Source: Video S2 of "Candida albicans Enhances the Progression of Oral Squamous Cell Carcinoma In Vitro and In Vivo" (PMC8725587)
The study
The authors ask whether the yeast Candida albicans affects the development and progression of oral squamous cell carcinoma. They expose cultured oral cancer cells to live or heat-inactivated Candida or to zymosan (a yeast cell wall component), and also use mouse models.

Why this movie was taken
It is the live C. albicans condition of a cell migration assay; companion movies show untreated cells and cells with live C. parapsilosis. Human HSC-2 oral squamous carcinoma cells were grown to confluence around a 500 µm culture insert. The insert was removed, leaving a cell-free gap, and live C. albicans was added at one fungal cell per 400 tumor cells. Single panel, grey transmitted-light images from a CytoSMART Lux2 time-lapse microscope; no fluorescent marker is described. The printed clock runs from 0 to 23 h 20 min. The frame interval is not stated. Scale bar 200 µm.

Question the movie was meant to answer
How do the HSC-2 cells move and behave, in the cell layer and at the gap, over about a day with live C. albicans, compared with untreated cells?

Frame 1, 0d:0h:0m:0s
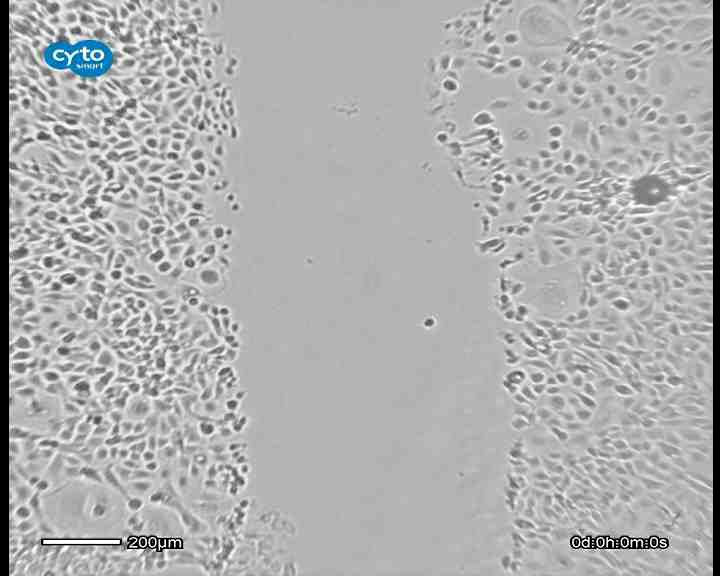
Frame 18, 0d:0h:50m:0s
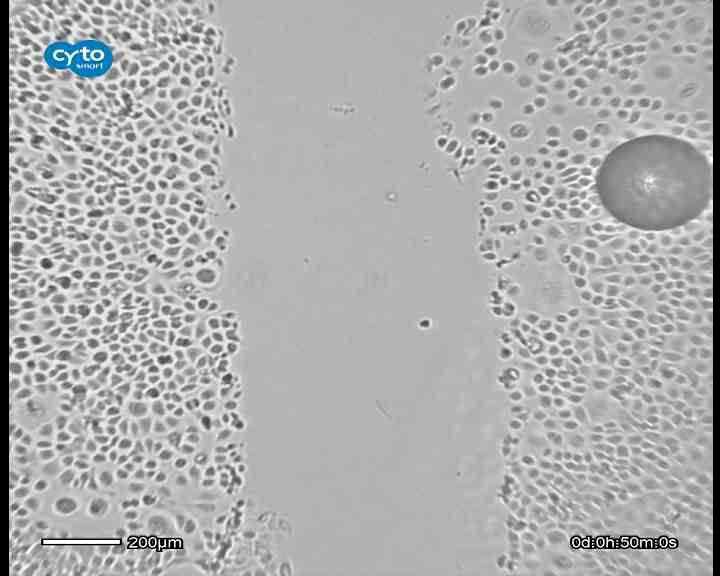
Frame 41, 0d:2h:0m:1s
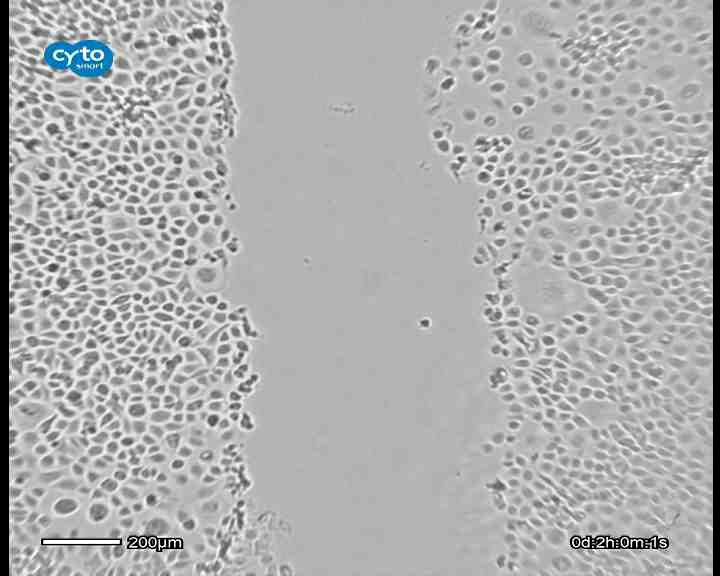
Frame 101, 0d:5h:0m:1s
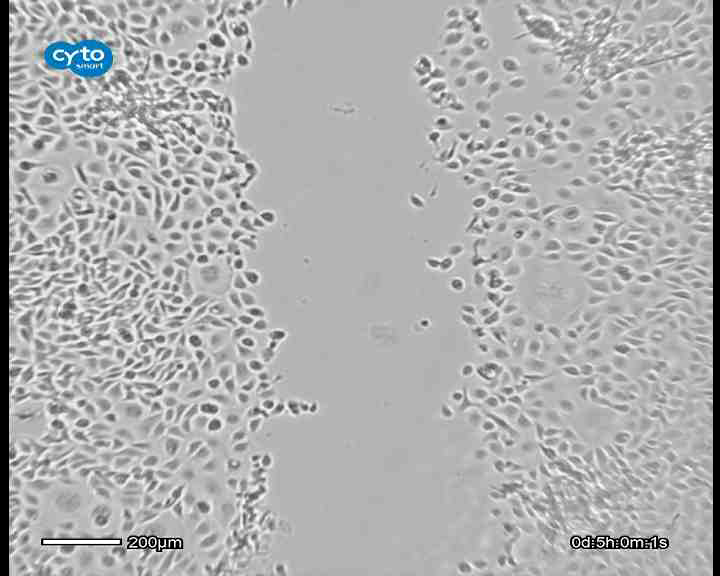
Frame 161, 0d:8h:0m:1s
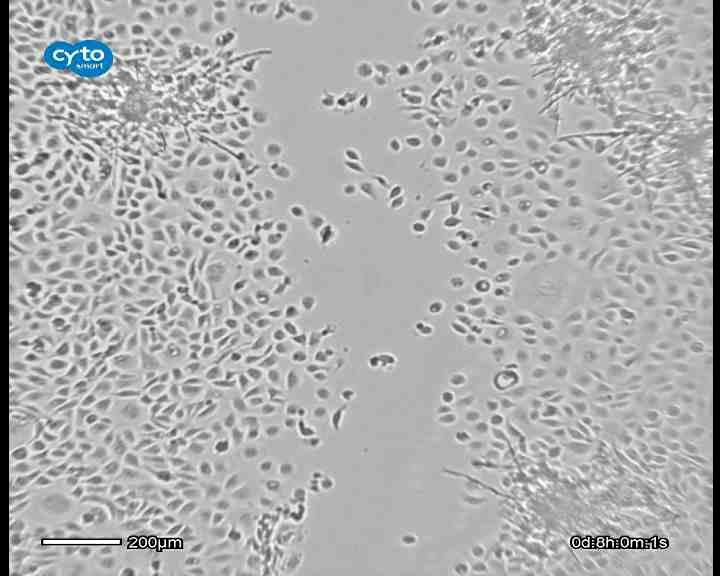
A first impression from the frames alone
HSC-2 cells drift toward individual C. albicans foci before domes form, leaving thinned zones nearby. Seen: from about 2 h, cells 100-300 µm from a focus move inward at about 5-10 µm/h. Cells crowd around the cores, and thinned areas with large flat cells open beside them, for example below the upper left focus by 3-5 h. Other points in the same layer, and the untreated companion field, show no such convergence (earlier tracking notes). Established: hyphae adhere to epithelial cells, and epithelial sheets transmit tension through junctions. Inference: the fungus turns the sheet's movement inward, partly away from the wound. The cause could be traction through junctions, capture by adhesion, or directed crawling. The background does not predict that epithelial tumor cells gather around a fungal colony at a range well beyond visible hyphae.

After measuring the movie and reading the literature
Tumor cell layer converges on Candida colonies
In one filmed well, mouth cancer cells streamed toward three of four visible young Candida albicans colonies between 2 and 5 hours, at roughly 5-30 µm per hour from up to 200-300 µm away, while the untreated layer showed no such gathering points; why they move is untested.

No movie here tests mechanism: there are no junction, traction or damage reporters, no hyphal label, no inert or dead clumps, and no second live Candida albicans well. What can be tested is whether tumor cells gather on colonies. They do, at 3 of 4 foci in this one well.

In the untreated HSC-2 layer, cells flow toward the gap. With live C. albicans, from about 2 h, the sheet also streams toward young colonies. I removed repeated frames, confirmed that gap debris stays fixed, and followed over 1100 cell-centred points per window through optical flow. At 2-5 h, mean inward speed at 80-300 µm is 6-29 µm/h at the upper left and lower right foci and 3-17 at the upper right. At 2-3.5 h, with common translation removed, these three are more convergent than every centre in the untreated movie and at least 99.9% of centres far from foci in the same sheet; the C. parapsilosis movie matches the weakest at 1.5% of centres. The fourth focus, cut by the frame edge, does not pass.

Several measurements limit this. At 1-2 h there is no ring-wide convergence. At 3.5-5 h the strongest centre of all lies on the wound edge without a colony, and C. parapsilosis reaches equal values at the gap. After 5 h gap closure swamps the control. The upper left focus draws cells from all four quadrants, including away from the wound; the lower right does so on its gap side only after 3.5 h; the gap side of the upper right moves outward throughout, and the fourth is mixed. Thinning is real but partial: at 150-250 µm it is transient at the upper left and lower right, and it is absent at the right-hand pair. Counts near the cores do not rise at the upper left or lower right, so piling up is inferred.

'Well beyond visible hyphae' is not secure. A rod about 150 µm long lies at the lower right focus by 2 h, and upper left tips are about 290 µm out by 5.5-6 h. Crawling along, or being reeled in by, hidden hyphae is nearly as likely as a sheet-level response. I still lean to the latter because kymograph traces are coherent.

The passages and figures read count detached cells and do not report convergence. The nearest opened paper describes Listeria mounds, where neighbours migrate together toward the focus. What is left as new is the early response of a tumor layer to an extracellular fungus; my literature search was limited. It is a new case of a known kind, awaiting replication.

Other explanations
1. Hidden hyphae: cells are reeled in by, or crawl along, hyphae in or under the layer. For: a fungus-like rod about 150 µm long at LR by 2 h, a dark UL strand over 150 µm at about 3 h, UL tips about 290 µm out by 5.5-6 h. Against: inflow comes from most directions, visible hyphae are few. About 35%; cannot be excluded.
2. Single-cell movement toward a fungal or damage signal. For: colony-centred. Against: sparse UR cells not recruited (confounded). About 15%.
3. Wound closure, drift, random swirls. Against: fixed debris, null in the untreated and same sheet at 2-5 h, gap-parallel inflow. For: the wound edge alone gives a stronger centre at (80,430), and some gap-side sectors move outward. About 4% as the whole cause.
4. Flow tracking fungus instead of cells: hyphae grow outward, tracked bodies move inward and look like cells. About 1%.
The bubble spoils R before about 1.5 h only.

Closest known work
Nearest, opened: PMC9257086, Listeria in MDCK layers: uninfected neighbours migrate together toward the infection focus, dependent on cell-cell adhesion, and infected cells pile into mounds (citing Bastounis 2021). Same: collective movement toward an infection focus. Differs: intracellular bacterium, about 16 h after infection, mechanism tested, non-tumor cells. Left as new: early (2-5 h on the clock) convergence of a tumor layer on an extracellular filamentous fungus, in a wounded sheet. PMC5508356, opened in excerpts: Candida slows closure of oral epithelial scratches; no movement toward colonies in those excerpts. PMC9246882 and PMC8755444: abstracts only, hyphal entry and repair at cell scale. Salmonella-driven epithelial contraction is recalled, not found in search.

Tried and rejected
Stage drift. Sector-balanced null crashed, replaced by a translation-removing fit. Fine texture as colony radius: too noisy. Wound pull as the whole cause. Misread fungus. Not upheld: range well beyond hyphae; lasting thinning at every focus and density rise at every core; convergence at R; a smooth outward front. The left-edge minimum at (480,20), near where hyphae later enter, is suggestive only and not counted.

